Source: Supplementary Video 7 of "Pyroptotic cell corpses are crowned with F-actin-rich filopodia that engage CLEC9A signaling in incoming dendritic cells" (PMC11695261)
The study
The authors image mouse and human cells, mainly primary mouse bone marrow-derived macrophages, in which inflammasomes have been activated, to examine the actin cytoskeleton and cell structure around pyroptosis, a lytic form of cell death. Gasdermin-D (GSDMD) is a protein that inflammasome caspases cleave to release a pore-forming fragment.

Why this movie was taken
It is the Gsdmd-/- half of a live calcium and actin comparison; a companion movie shows wild-type cells. The macrophages here lack GSDMD, were primed with LPS, and were given nigericin (5 µM, activates the NLRP3 inflammasome) together with both dyes just before imaging. Fluo-4 (captioned cyan; blue to white in the frames) reports calcium, brighter when calcium rises; SiR-actin (magenta) labels F-actin. Single panel, spinning disk confocal Z-stacks, one time point per minute; printed clock 0 to 44 min. Whether each frame is a projection is not stated for this movie. Scale bar 10 µm.

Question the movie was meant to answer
In macrophages without GSDMD, what happens to the calcium signal, F-actin labelling and cell shape after nigericin, and when?

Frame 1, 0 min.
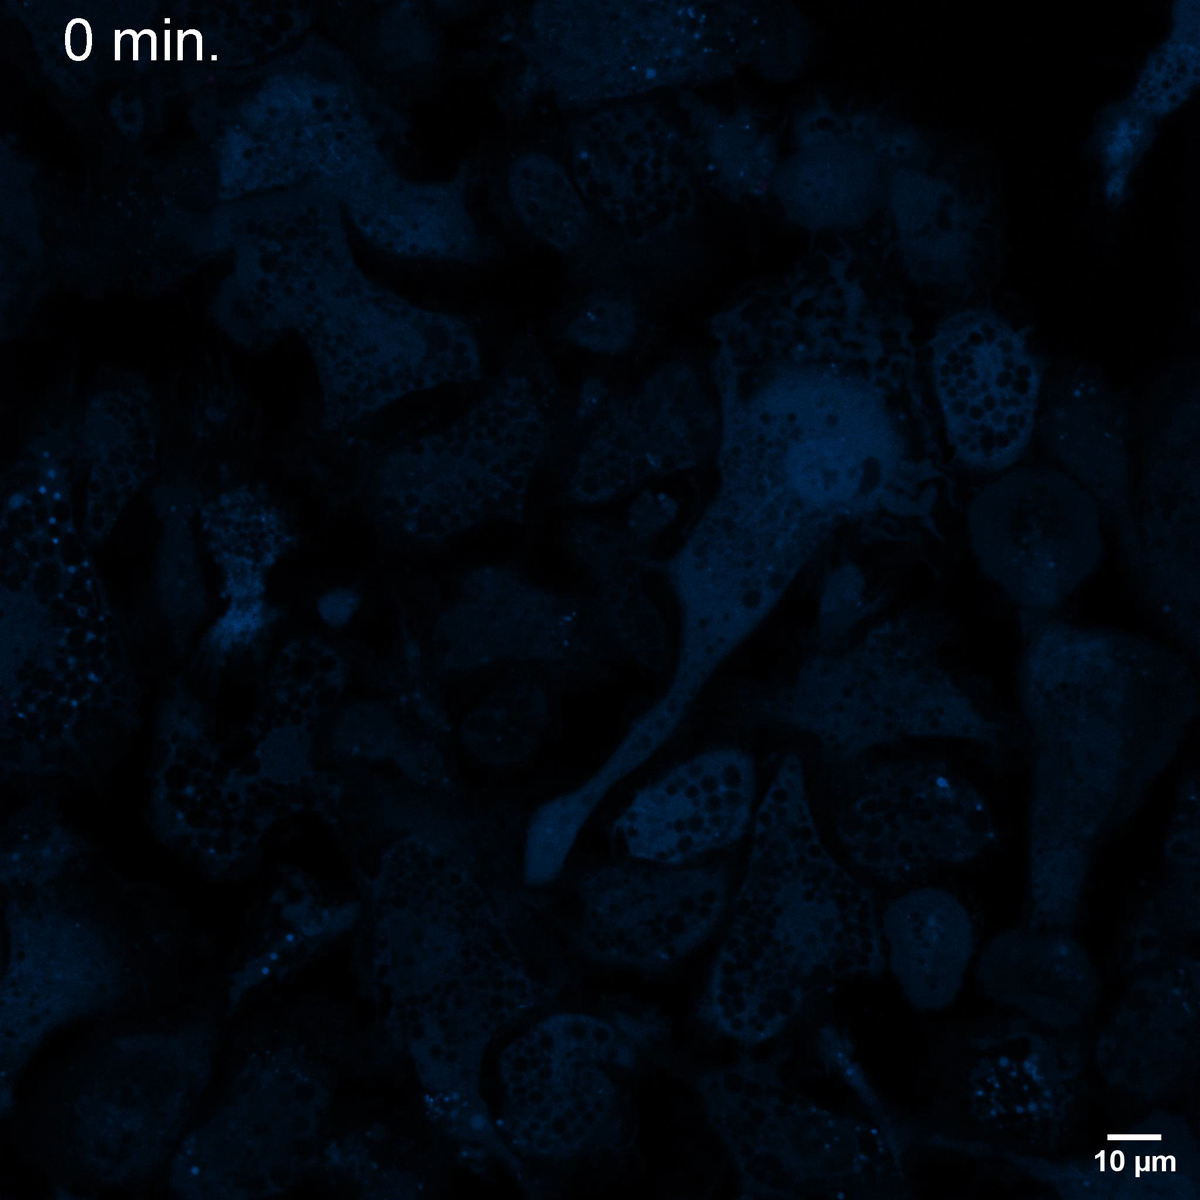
These are bone marrow-derived macrophages, adherent phagocytes that hold cytosolic calcium low by pumping it out and into the ER, and that use F-actin to spread, ruffle and engulf. LPS has primed them, raising NLRP3 and pro-IL-1β. Nigericin, known from other work to exchange potassium for protons across membranes, drains cell potassium and so triggers NLRP3 to activate caspase-1. Normally caspase-1 would cleave GSDMD, whose pores admit calcium and lead toward lysis. These cells lack GSDMD, so the experiment asks which calcium, actin and shape changes still occur without that pore.

At the start the macrophages appear intact and at low calcium: Fluo-4 is dim in nearly all of them, and many are still spread or elongated, one with a long tail. Differences between cells may partly reflect dye uptake, since Fluo-4 was added only just before imaging. Many cells are already packed with round, dye-excluding vacuoles; these are probably macropinosomes or endosomes, perhaps swollen by nigericin's ion exchange, though no untreated frame exists to test that. Bright puncta beside some vacuoles may be dye trapped in organelles. SiR-actin shows essentially no labelling, most likely because this fluorogenic probe has yet to enter and bind filaments, so F-actin cannot be judged yet.

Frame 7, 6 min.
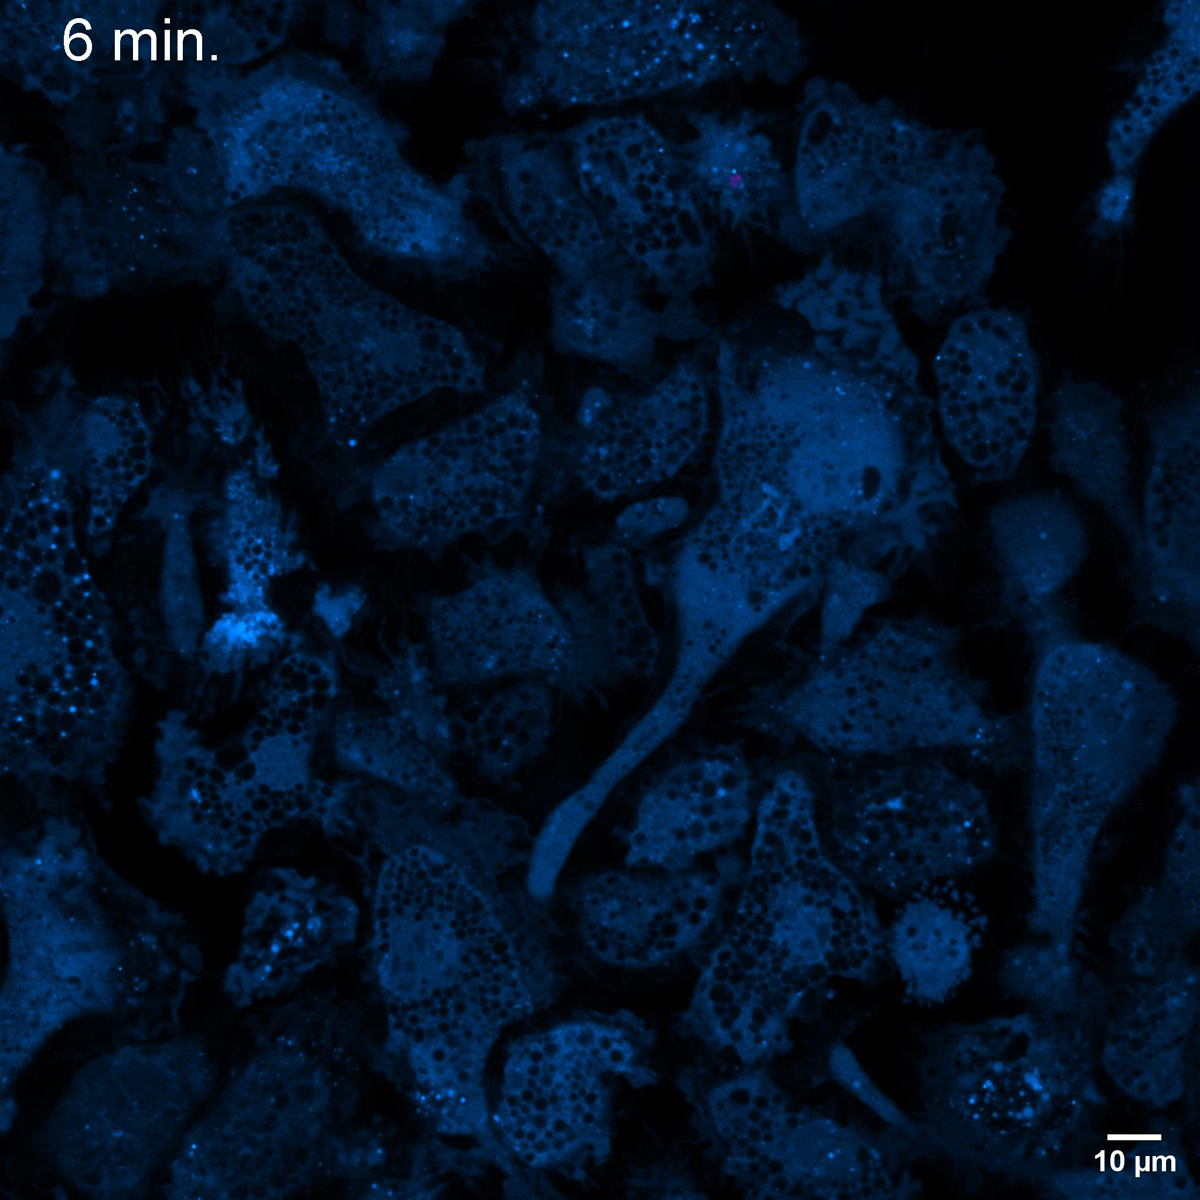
The macrophages keep their membranes intact and take on a stronger Fluo-4 signal almost everywhere, in a gradual, field-wide climb. This is probably largely dye loading, as esterases trap freshly added Fluo-4, though a modest calcium rise after nigericin cannot be excluded. More telling is one slender, smooth cell that brightens about threefold by 1 min and falls back toward the field's level over the next three minutes: loading should not reverse like that, so this is probably a calcium transient, cleared by pumps that still work. Its slender, vacuolated neighbour stays bright, most strongly at one end.

Vacuoles are now evident in more cells, including several that looked smooth at the start. Swelling of endosomes by nigericin's ion exchange would explain this, but better dye contrast and a focus shift also contribute. The latter may also account for the newly visible spiky edges. Most cells remain spread, and none visibly empties of dye. SiR-actin labels only an isolated speck, so F-actin still cannot be judged.

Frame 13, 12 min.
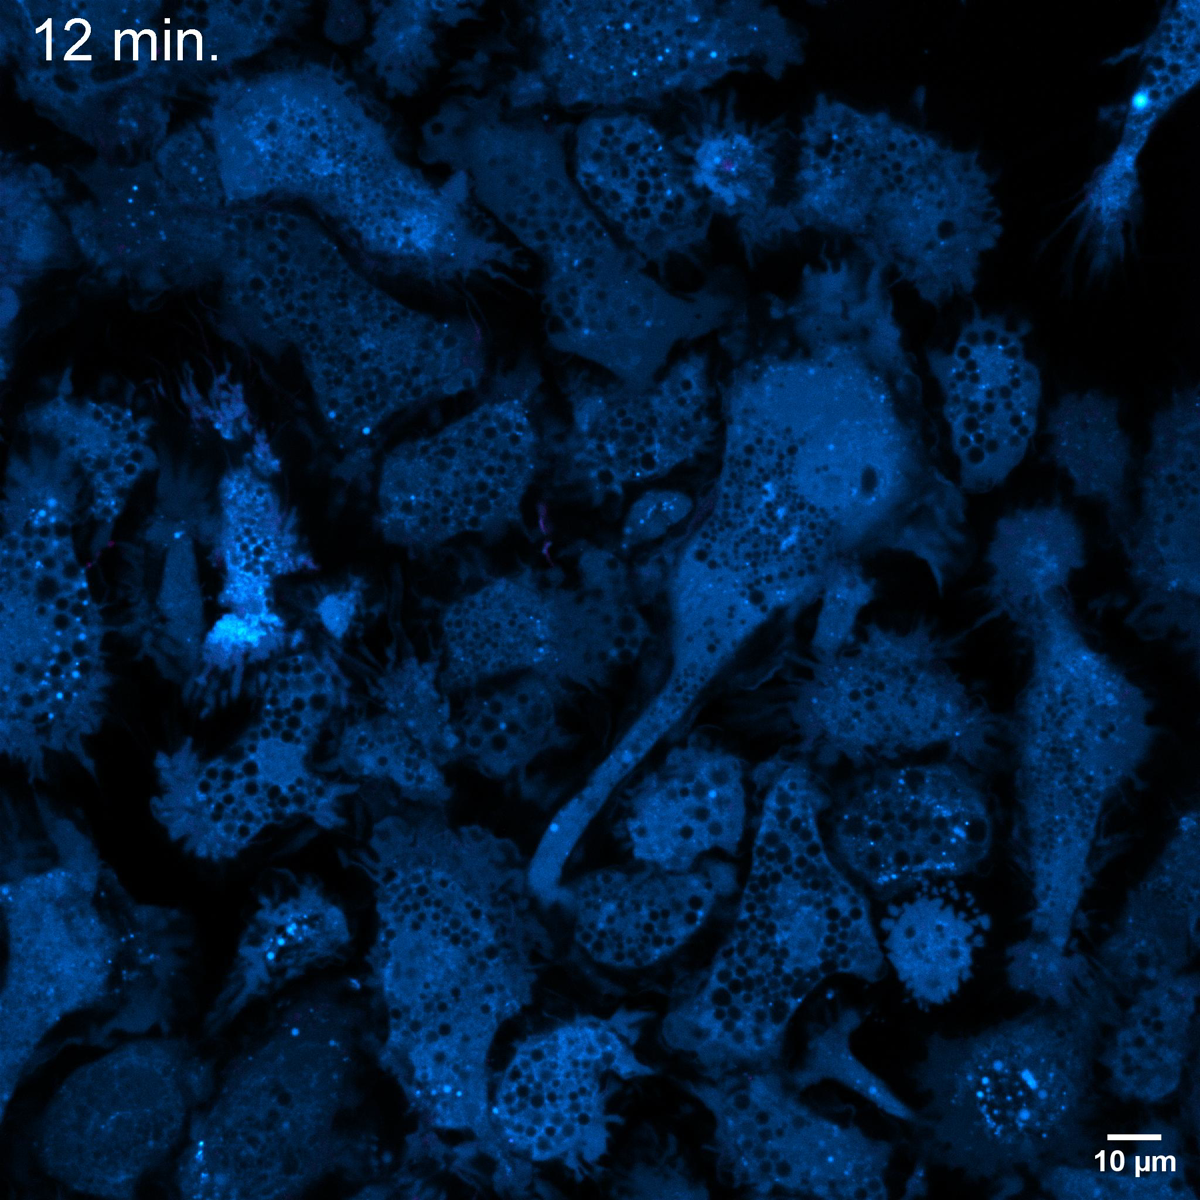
The macrophages remain intact, and their Fluo-4 signal continues a slow, shared rise, with no cell emptying of dye or ballooning. Without GSDMD pores this is expected, though it may simply be early; continued dye loading still cannot be separated from a modest calcium rise. One cell at the field's edge brightens by about 40% at 9 min and drops back a minute later, perhaps a brief calcium transient, although its outline in the focal plane changes too. The slender vacuolated cell remains the brightest, especially at one end, so its calcium is probably persistently raised there, although thickness or dye load could contribute. In a tailed cell at another edge of the field, one intense spot appears by 11 min and persists, more like a calcium-rich or dye-trapping compartment than a cell-wide calcium wave.

The vacuoles persist without clear growth, so any swelling caused by nigericin probably happened earlier or is slow. Fringed edges become clearer across the field, probably adherent protrusions or retraction fibres, but the simultaneous sharpening suggests a focal shift contributes. SiR-actin now faintly marks a few wisps and cell edges, suggesting the probe is starting to bind F-actin; labelling is too sparse to show any reorganisation.

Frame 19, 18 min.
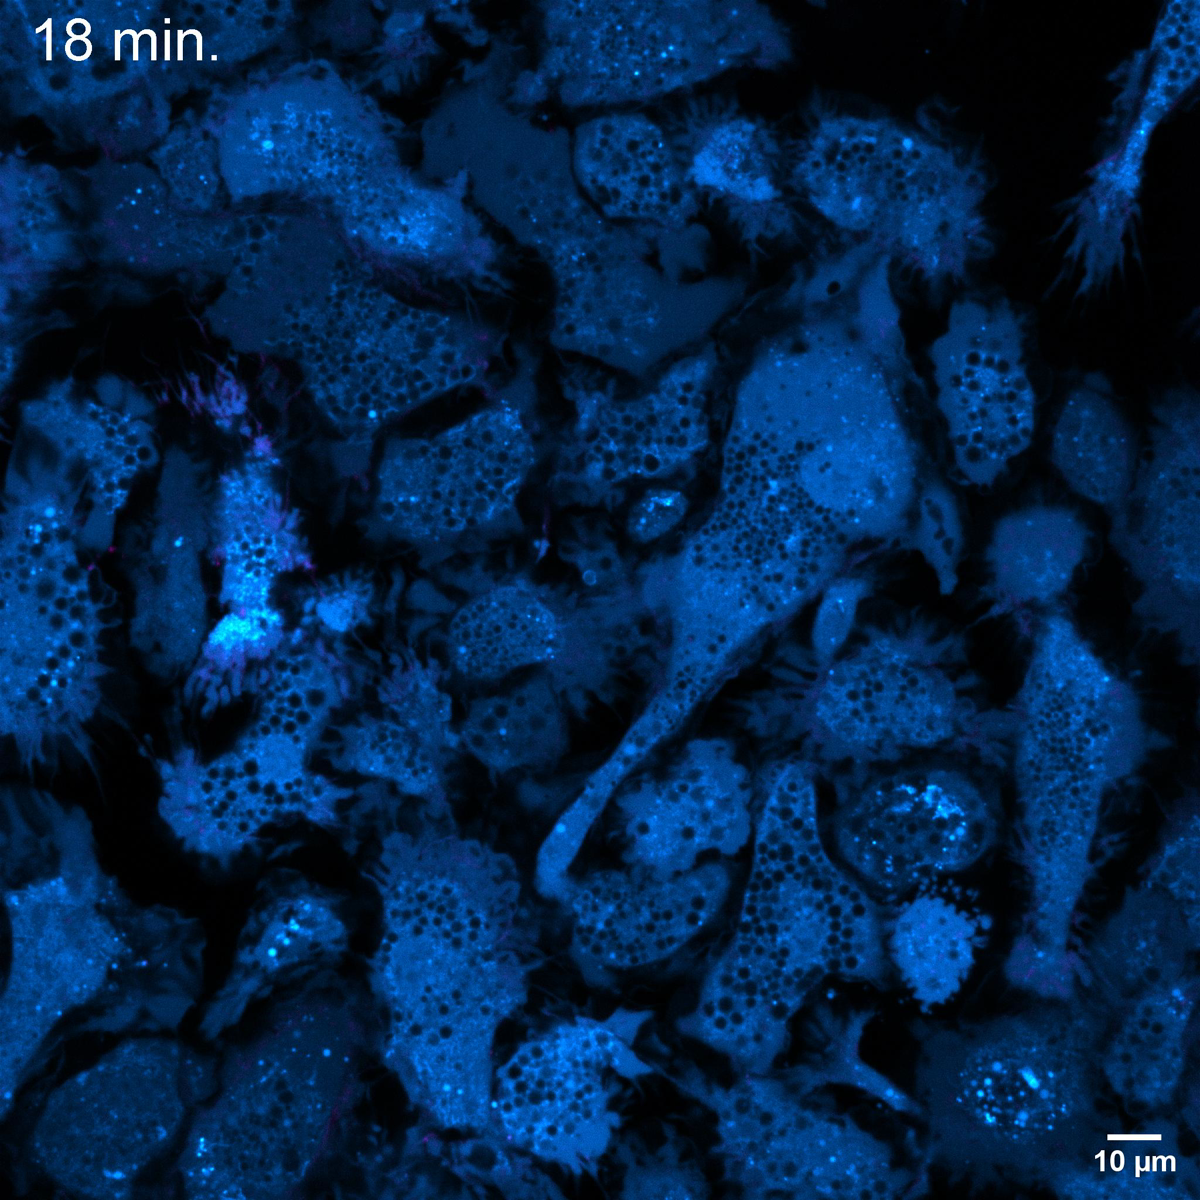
The macrophages still hold their dye and keep distinct outlines, so none shows the overt rupture or sustained cell-wide calcium surge that GSDMD pores would be expected to promote. Fluo-4 keeps climbing across the field, by about a third since 12 min, most simply because dye loading is still going on. Against this drift, one vacuolated cell near the lower edge brightens by about a fifth or more at 15 min, falls back at 16 min and rises again at 17 min, as one whole cell. Such quick, reversible steps are probably calcium pulses, released from stores or admitted from outside and then pumped away. The intense spot in the tailed cell disappears between 14 and 15 min while the cell stays intact; a compartment emptying or moving out of focus could explain this.

F-actin is becoming readable: SiR-actin strengthens gradually along the fringes of the slender vacuolated cell and faintly at other spiky margins. This fits probe binding to filaments in protrusions or retraction fibres; it need not mean new polymerisation. Several cell bodies look rounder and more sharply separated from their fringed skirts, suggesting modest retraction with adhesions left behind, although a focal shift may exaggerate it. Vacuoles persist, with no general further swelling.

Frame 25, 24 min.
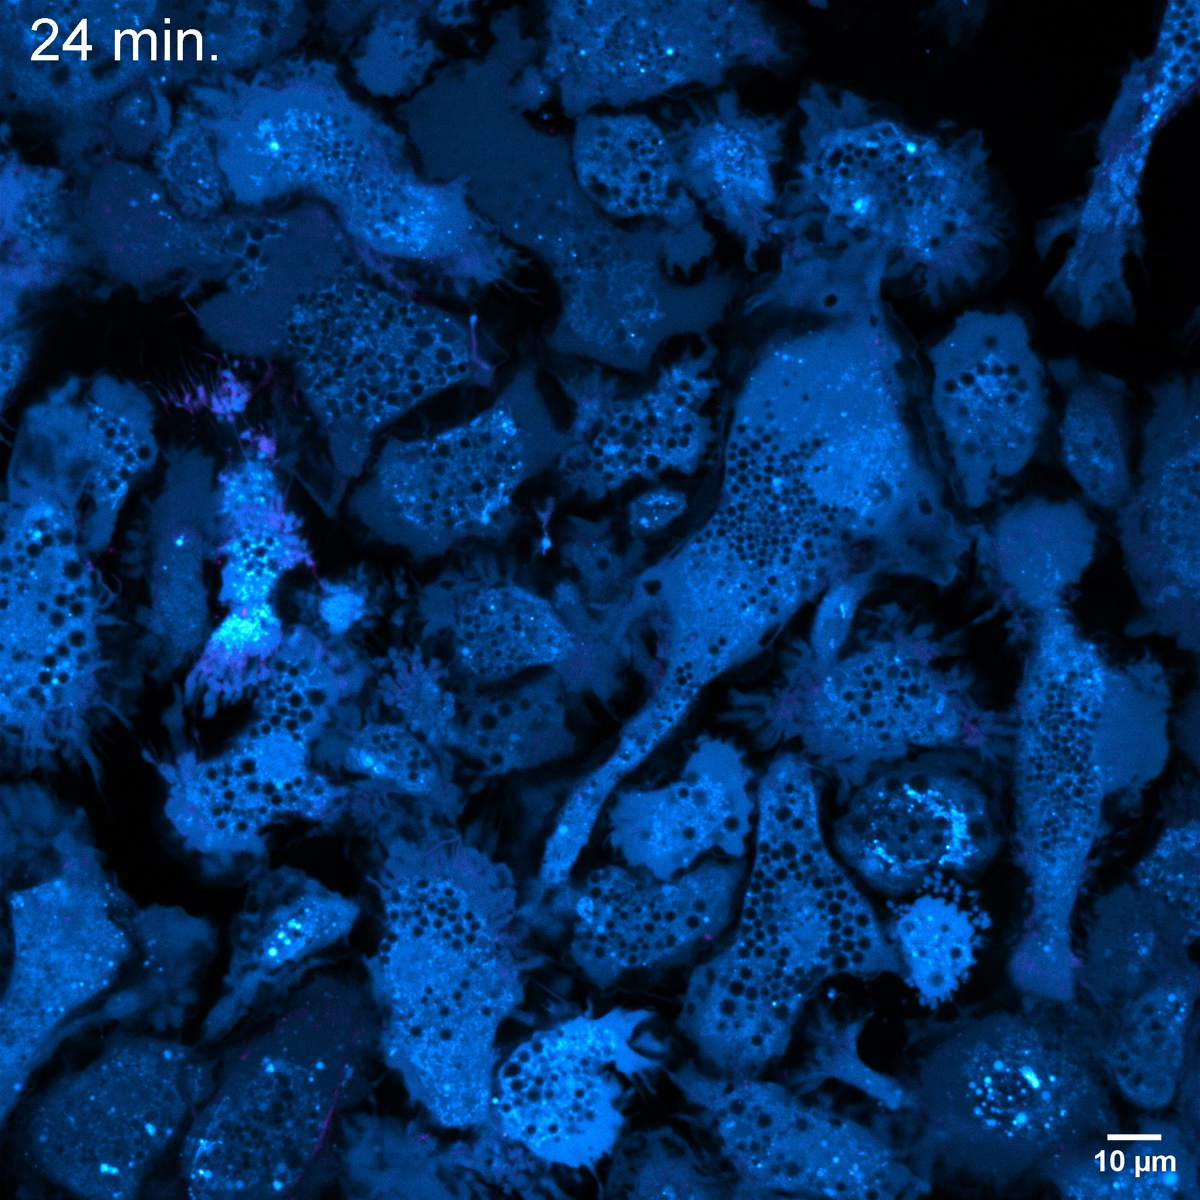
The macrophages still hold their dye, and several appear to be extending thin margins rather than collapsing. Along the flank of the large tailed cell, a narrow pointed flap broadens step by step from about 20 min into a thin sheet. A vacuolated neighbour gains a smooth rim, and the spiky foot of the cell beside the open gap becomes more sheet-like. Lamella formation normally depends on actin assembly, so these cells probably retain working cytoskeletons. A focal plane closer to the substrate could exaggerate this, but the flap's progressive reshaping suggests real protrusion, which weakens my earlier suggestion of general retraction.

The shared Fluo-4 climb continues, and single cells pulse on top of it. The vacuolated cell near the lower edge rises at 20 min, dips, and rises again at 23–24 min. A pale, dimmer cell nearby brightens up to 23 min and loses about a third of its signal by 24 min while keeping its outline, so its calcium is probably raised briefly and then cleared without rupture. SiR-actin strengthens slightly on the slender vacuolated cell's fringes and marks a few thin strands elsewhere, but is too sparse to show filaments driving the new sheets.

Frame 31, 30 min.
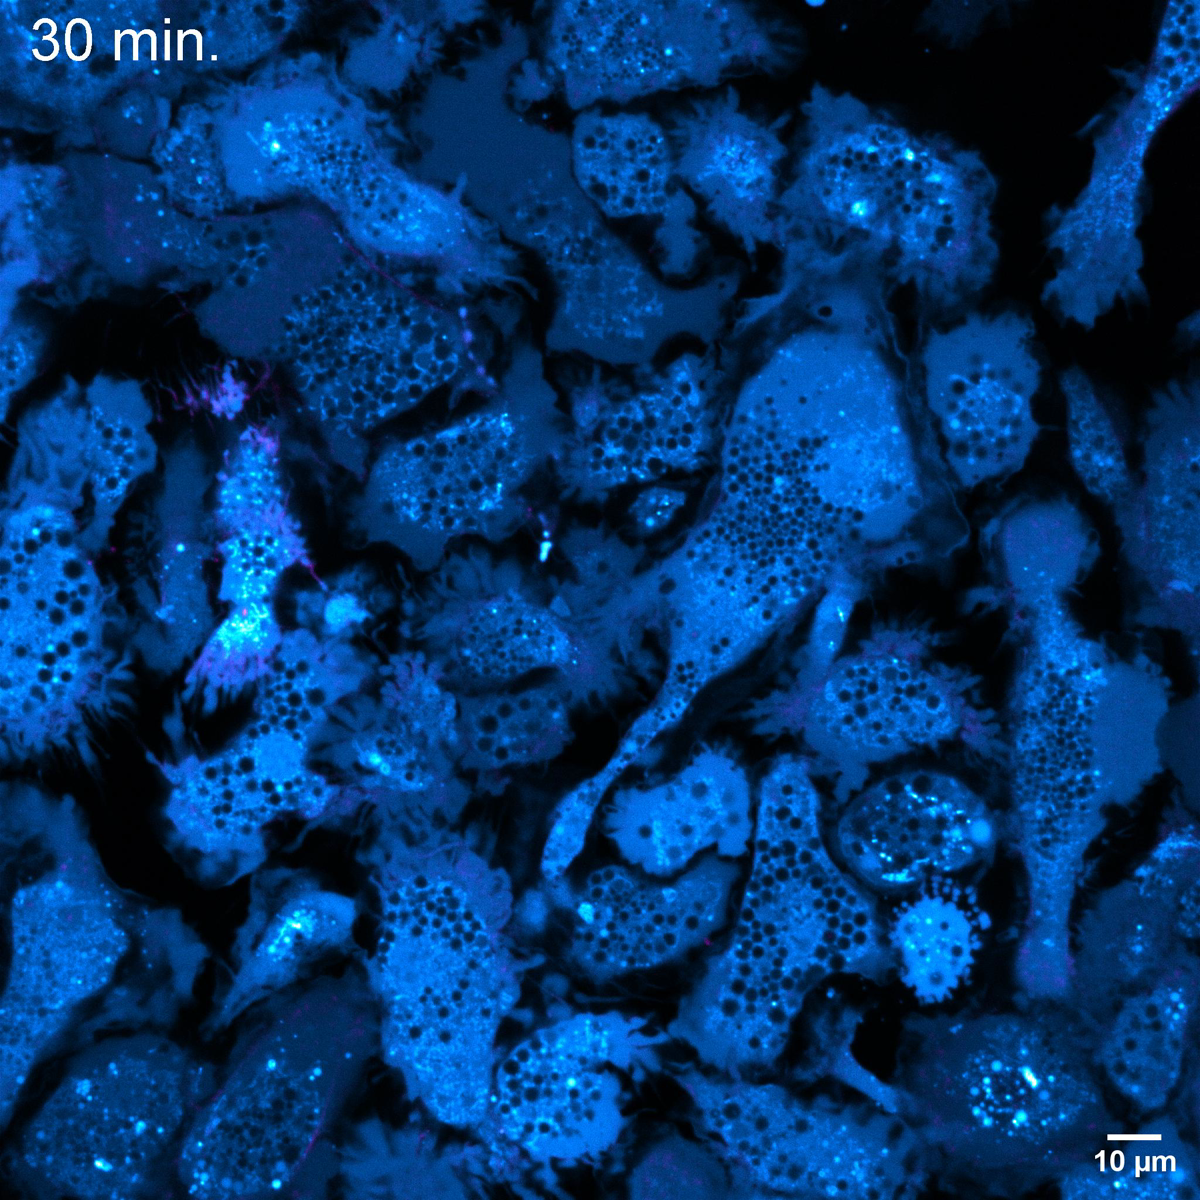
The macrophages stay intact and dye-filled half an hour after nigericin, but the thin margins are remodelling rather than simply spreading. The large tailed cell's flank sheet fades progressively into a thin, wrinkled skirt, sharply set off from the thick cell body. This is probably thinning, ruffling or partial withdrawal, though focus may contribute. Its vacuolated neighbour meanwhile turns a smoother outline into short spikes, so behaviour differs between cells.

The vacuolated cell near the lower edge pulses again: its Fluo-4 climbs through 24 min, peaks at 25 min and loses nearly a quarter within the next minute, with a smaller rise at 27 min, while the cell stays whole. Repeated rises a few minutes apart point to calcium oscillations cleared by pumps; lysis would empty the cell for good.

SiR-actin still marks mainly the slender vacuolated cell's fringes. One SiR-labelled strand between two cells lengthens, fills with Fluo-4 as it condenses, then breaks at 30 min into faint beads that have lost most of that brightness. It is probably a retraction fibre or membrane tether pinching apart. A small bright cell with round vesicles or blebs at its edge keeps its compact shape, possibly stressed but not visibly ruptured.

